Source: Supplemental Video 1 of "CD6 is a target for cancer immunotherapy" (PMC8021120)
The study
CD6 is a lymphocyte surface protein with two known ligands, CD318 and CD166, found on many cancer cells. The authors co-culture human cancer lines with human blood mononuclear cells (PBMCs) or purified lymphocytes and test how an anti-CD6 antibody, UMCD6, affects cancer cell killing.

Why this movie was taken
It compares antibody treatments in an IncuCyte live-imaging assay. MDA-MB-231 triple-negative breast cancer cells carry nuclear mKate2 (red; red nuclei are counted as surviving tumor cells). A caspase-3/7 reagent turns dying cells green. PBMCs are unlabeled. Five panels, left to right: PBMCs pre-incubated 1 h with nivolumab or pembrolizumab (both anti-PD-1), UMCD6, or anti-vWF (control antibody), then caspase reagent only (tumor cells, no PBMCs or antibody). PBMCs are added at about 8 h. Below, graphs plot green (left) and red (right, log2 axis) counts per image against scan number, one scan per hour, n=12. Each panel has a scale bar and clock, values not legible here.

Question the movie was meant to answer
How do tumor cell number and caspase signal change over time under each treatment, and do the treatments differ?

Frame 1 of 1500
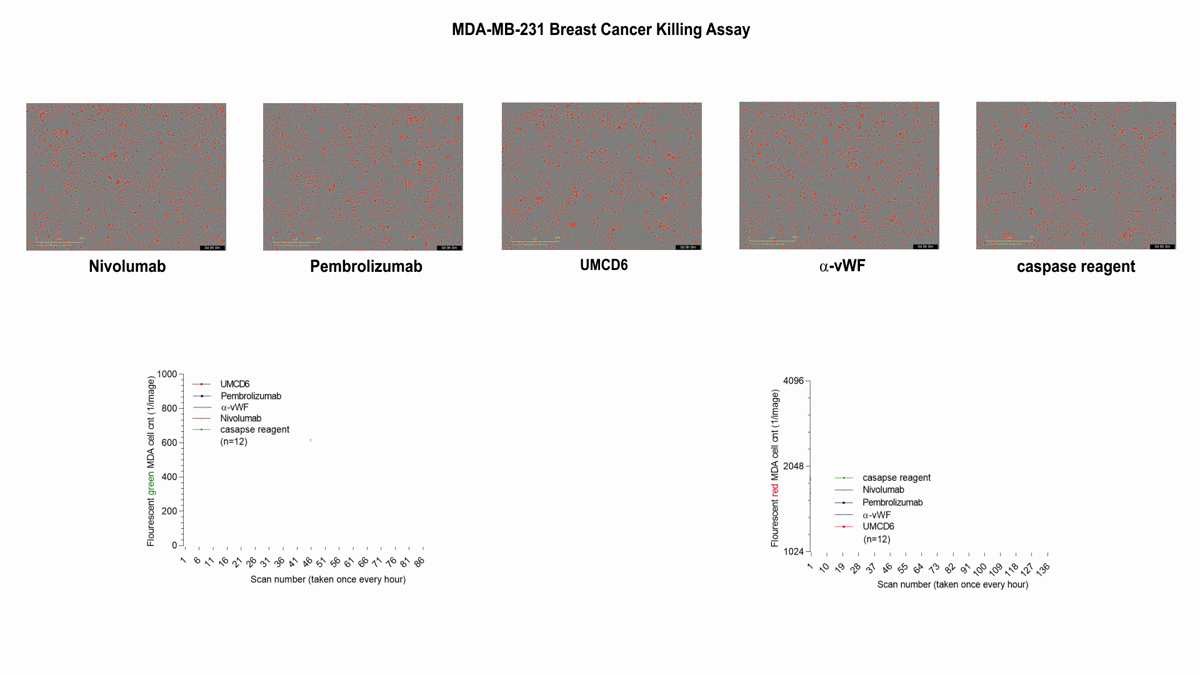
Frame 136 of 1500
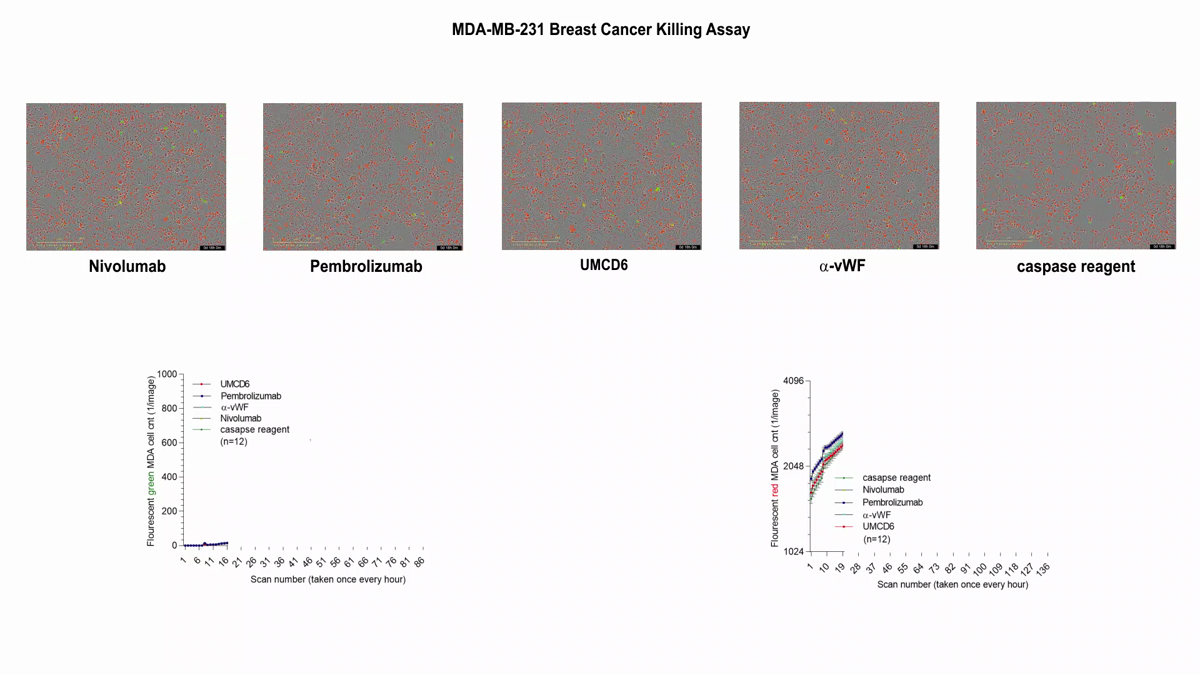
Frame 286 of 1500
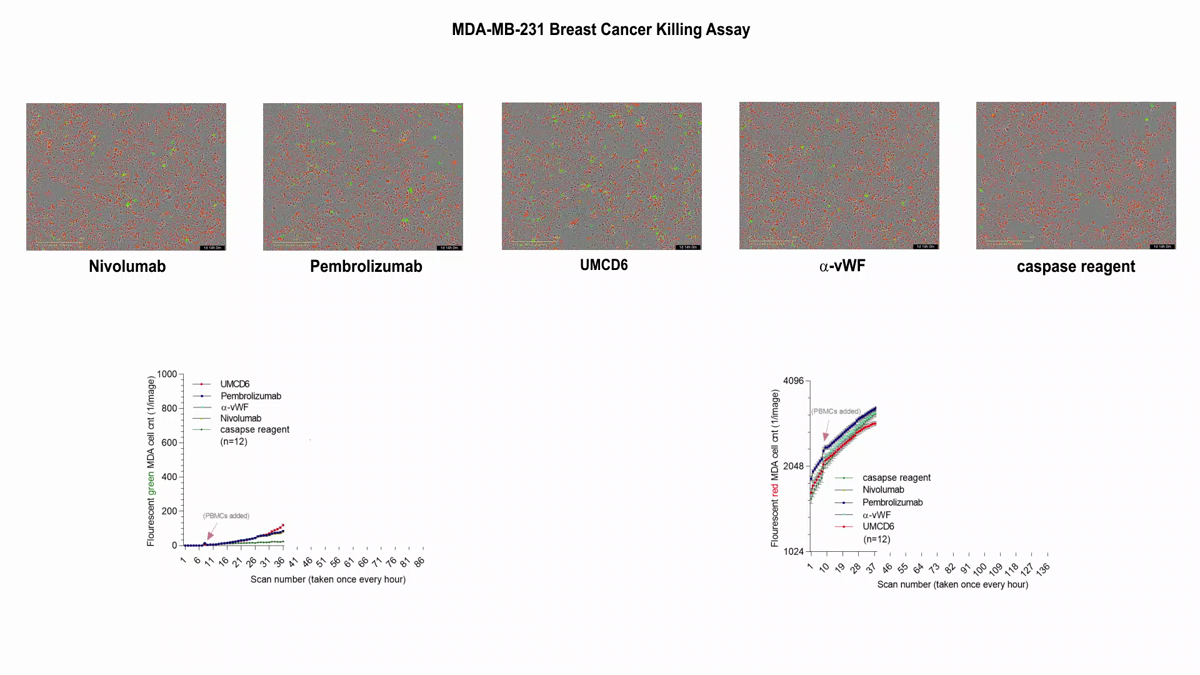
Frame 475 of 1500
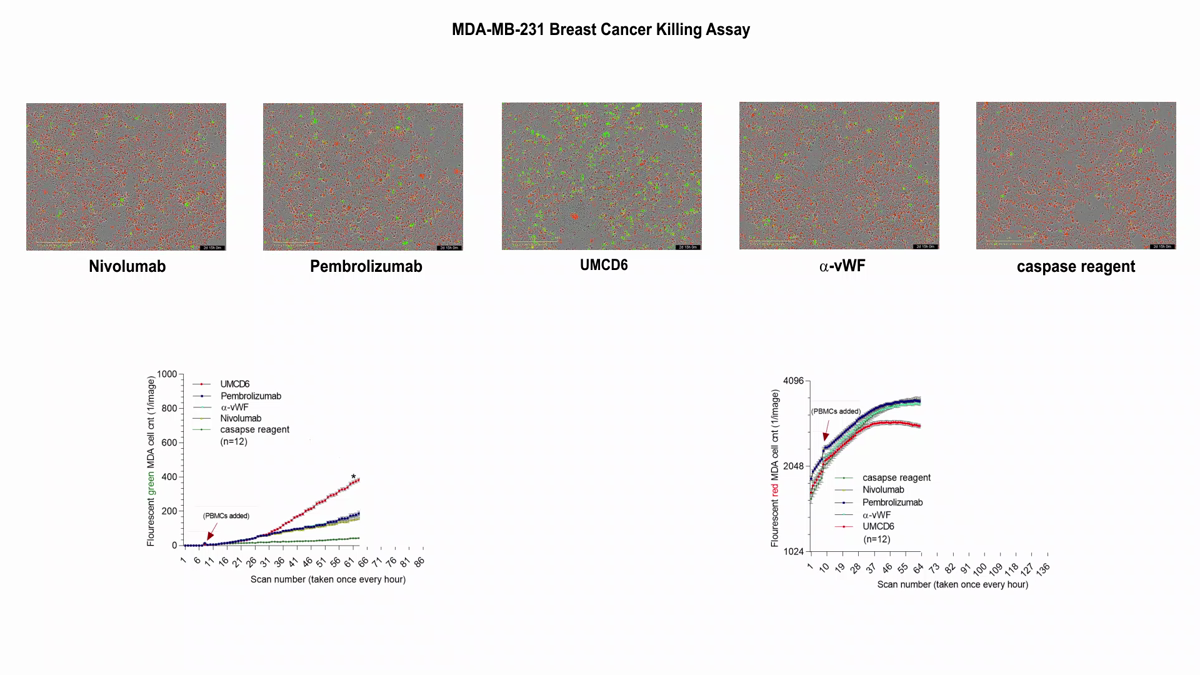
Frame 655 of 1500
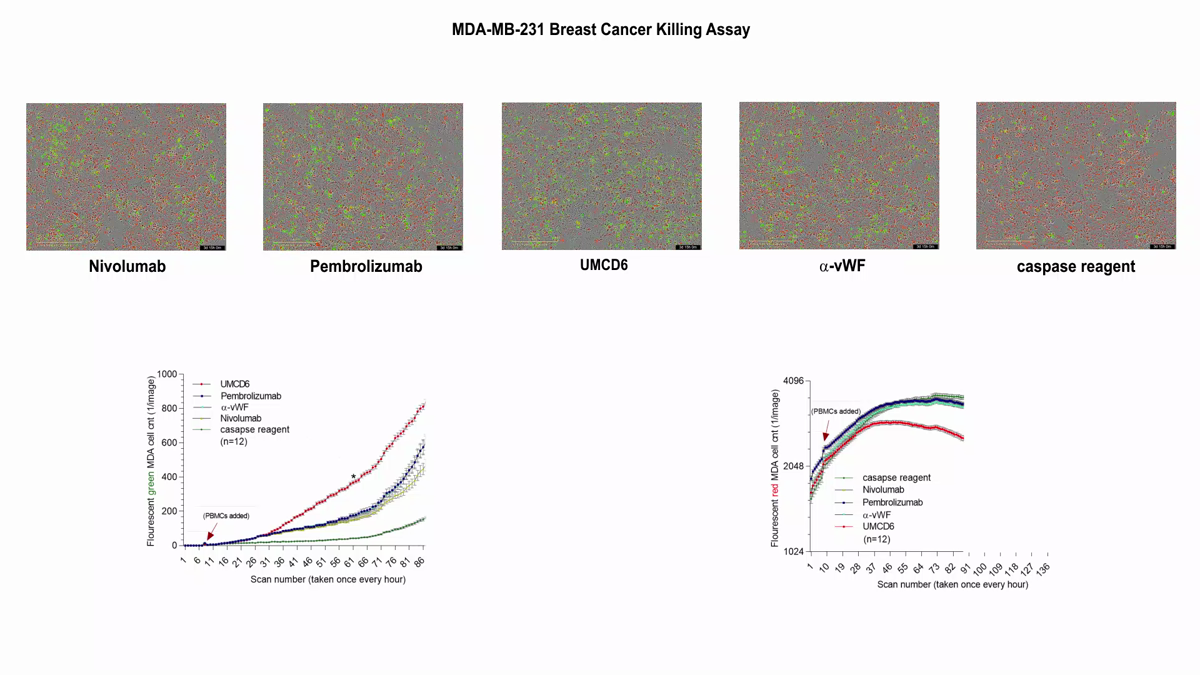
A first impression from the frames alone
UMCD6 tumor-cell deficit looks larger than caspase-positive cells explain, so growth arrest or caspase-independent death may contribute. Seen: around 38 h the UMCD6 mKate2 curve is already bending away from the others, while its caspase excess over the other PBMC wells is only about 30-40 cells per image. By about 87 h UMCD6 holds roughly 700-800 fewer mKate2 nuclei than the other PBMC wells, with a caspase excess of about 200-400. UMCD6 wells started fairly low, so part of the gap is inherited. Known: activated lymphocytes release interferon-gamma and TNF, which can slow tumor division, and perforin can lyse cells with little lasting caspase signal. Inference: UMCD6 could add cytostasis or caspase-independent killing to apoptosis. The simplest alternative is that caspase counts capture only dead cells still present, so clearance hides many deaths. This qualifies the notes' reading that the deficit is mainly apoptosis.

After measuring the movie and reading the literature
Caspase counts do not balance tumor-cell losses
In one 12-well breast cancer assay, anti-CD6-treated immune cells left about 1.4 to 3 times more tumor cells missing than the excess of caspase-positive objects, but this imbalance lasts in only 2 of the 5 comparisons examined and reverses in others, so it most likely reflects incomplete counting; slower division and caspase-free death were not tested.

No tool here could separate division from death: panels are too small to track nuclei, and the assay has no membrane dye or cytokine blockade. The cause of the mismatch is therefore untested.

Seen, in one experiment of 12 wells per arm: by 87 h UMCD6 wells hold 727-806 fewer red nuclei than anti-vWF or pembrolizumab wells, with about 236 more green objects than pembrolizumab. After scaling for unequal seeding the deficit is 494-610. The ratio of deficit to green excess is 1.4-3.1 from 37 to 87 h. The observation stands.

Does this imply growth arrest or caspase-independent death? Before caspase signals separate, UMCD6 wells double every 56 h, like pembrolizumab and close to anti-vWF at 52 h. Growth parts at 28-37 h, when the paper reports caspase excess becoming significant. Arrest starting together with killing remains possible.

The mismatch is not consistent: of five comparisons it lasts in two (this movie, and NCI-H460), LNCaP is near parity after 50 h, and Figs 2C-D and 5E-F, the same MDA-MB-231 line, reverse it by eye. That speaks against a fixed extra mechanism and for a readout whose efficiency varies.

The readout offers reasons. Green is an instantaneous count of objects above 100 um2, in cultures with profound clumping. H460 wells lost about 464 nuclei while gaining about 237 green objects, which slower division alone cannot do, though caspase-independent lysis or red clumping could. Scoring half to three fifths of excess deaths reproduces the green curve.

Against my reading: green blobs in the UMCD6 field are at most 1.6 times larger than in anti-vWF, and no larger at 37 or 87 h, where the mismatch persists; the larger area per plotted count partly reflects an unrepresentative field. Merging alone is insufficient, and clearance alone fits poorly against anti-vWF. In H460 at 85 h, and by eye in Fig 5A-B near 52 h, red is below pembrolizumab or control without green excess. I lowered the readout explanation to about 60%.

The source plots both curves and says 'inhibited growth and survival' without splitting them. Drug GRADE already describes losses exceeding counted dead cells. What is new is only the arithmetic for this assay. Most likely a counting limit plus unequal seeding; added cytostasis is neither shown nor excluded.

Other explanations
1. Cytostasis (IFN-g/TNF) adding to death: about 30% for a measurable part, not exclusive. For: growth slows at 28-37 h with little green excess; the two early windows above; itolizumab, another anti-CD6, raises IFN-g from lymphocytes with MDA-MB-231. Against: no slowing versus pembrolizumab before caspase excess; reversed mismatch in Figs 2C-D and 5E-F.
2. Caspase-independent lysis: about 20%. For: H460 net loss exceeds green gain; perforin and granzyme B rise. Against: nothing direct; an unscored apoptotic cell looks the same.
3. Starting density: real, partial; removes 117 (vWF) to 312 (pembrolizumab) of 727-806 at 87 h.
4. Red undercounting in clumps: about 20% as a contributor; unresolvable here.
5. Lost offspring of early deaths: small; required losses at 61 h 393/287 against deficits 420/297.

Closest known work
Nearest: PMC7394473, Drug GRADE (opened): separates arrest from death by live and dead counts, and notes cases where population loss exceeds measured dead cells, citing entosis and unequal live/dead sensitivity. Same logic; drugs, not lymphocytes.
PMC8021120 (opened, source): same curves, 'inhibited growth and survival', no balance.
PMC13511485 (opened): same assay in SUM lines; no division/death split in passages read.
PMC10821976 (opened): UMCD6 in vivo and NK; no split in passages read.
PMC12086168 (opened): itolizumab raises IFN-g and killing; supports rival 1 only.
PMC9103004 (opened): IFN-g+TNF arrest melanoma lines.
Left as new: only the arithmetic for this one assay and its failure to hold across the paper's other assays.

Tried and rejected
Comparison without seeding correction (overstates the gap by 117-312 at 87 h). First green-axis calibration was wrong; redone in a check. vWF green hidden under pembrolizumab, so not digitised. Clumping as sole cause: rejected, since blob size differs at most 1.6-fold and not at 37 or 87 h. Clearance alone against vWF: poor fit (rms 43 versus 24 for constant detection). Panel areas after about frame 1100 not used for rates: panels static, values jump.

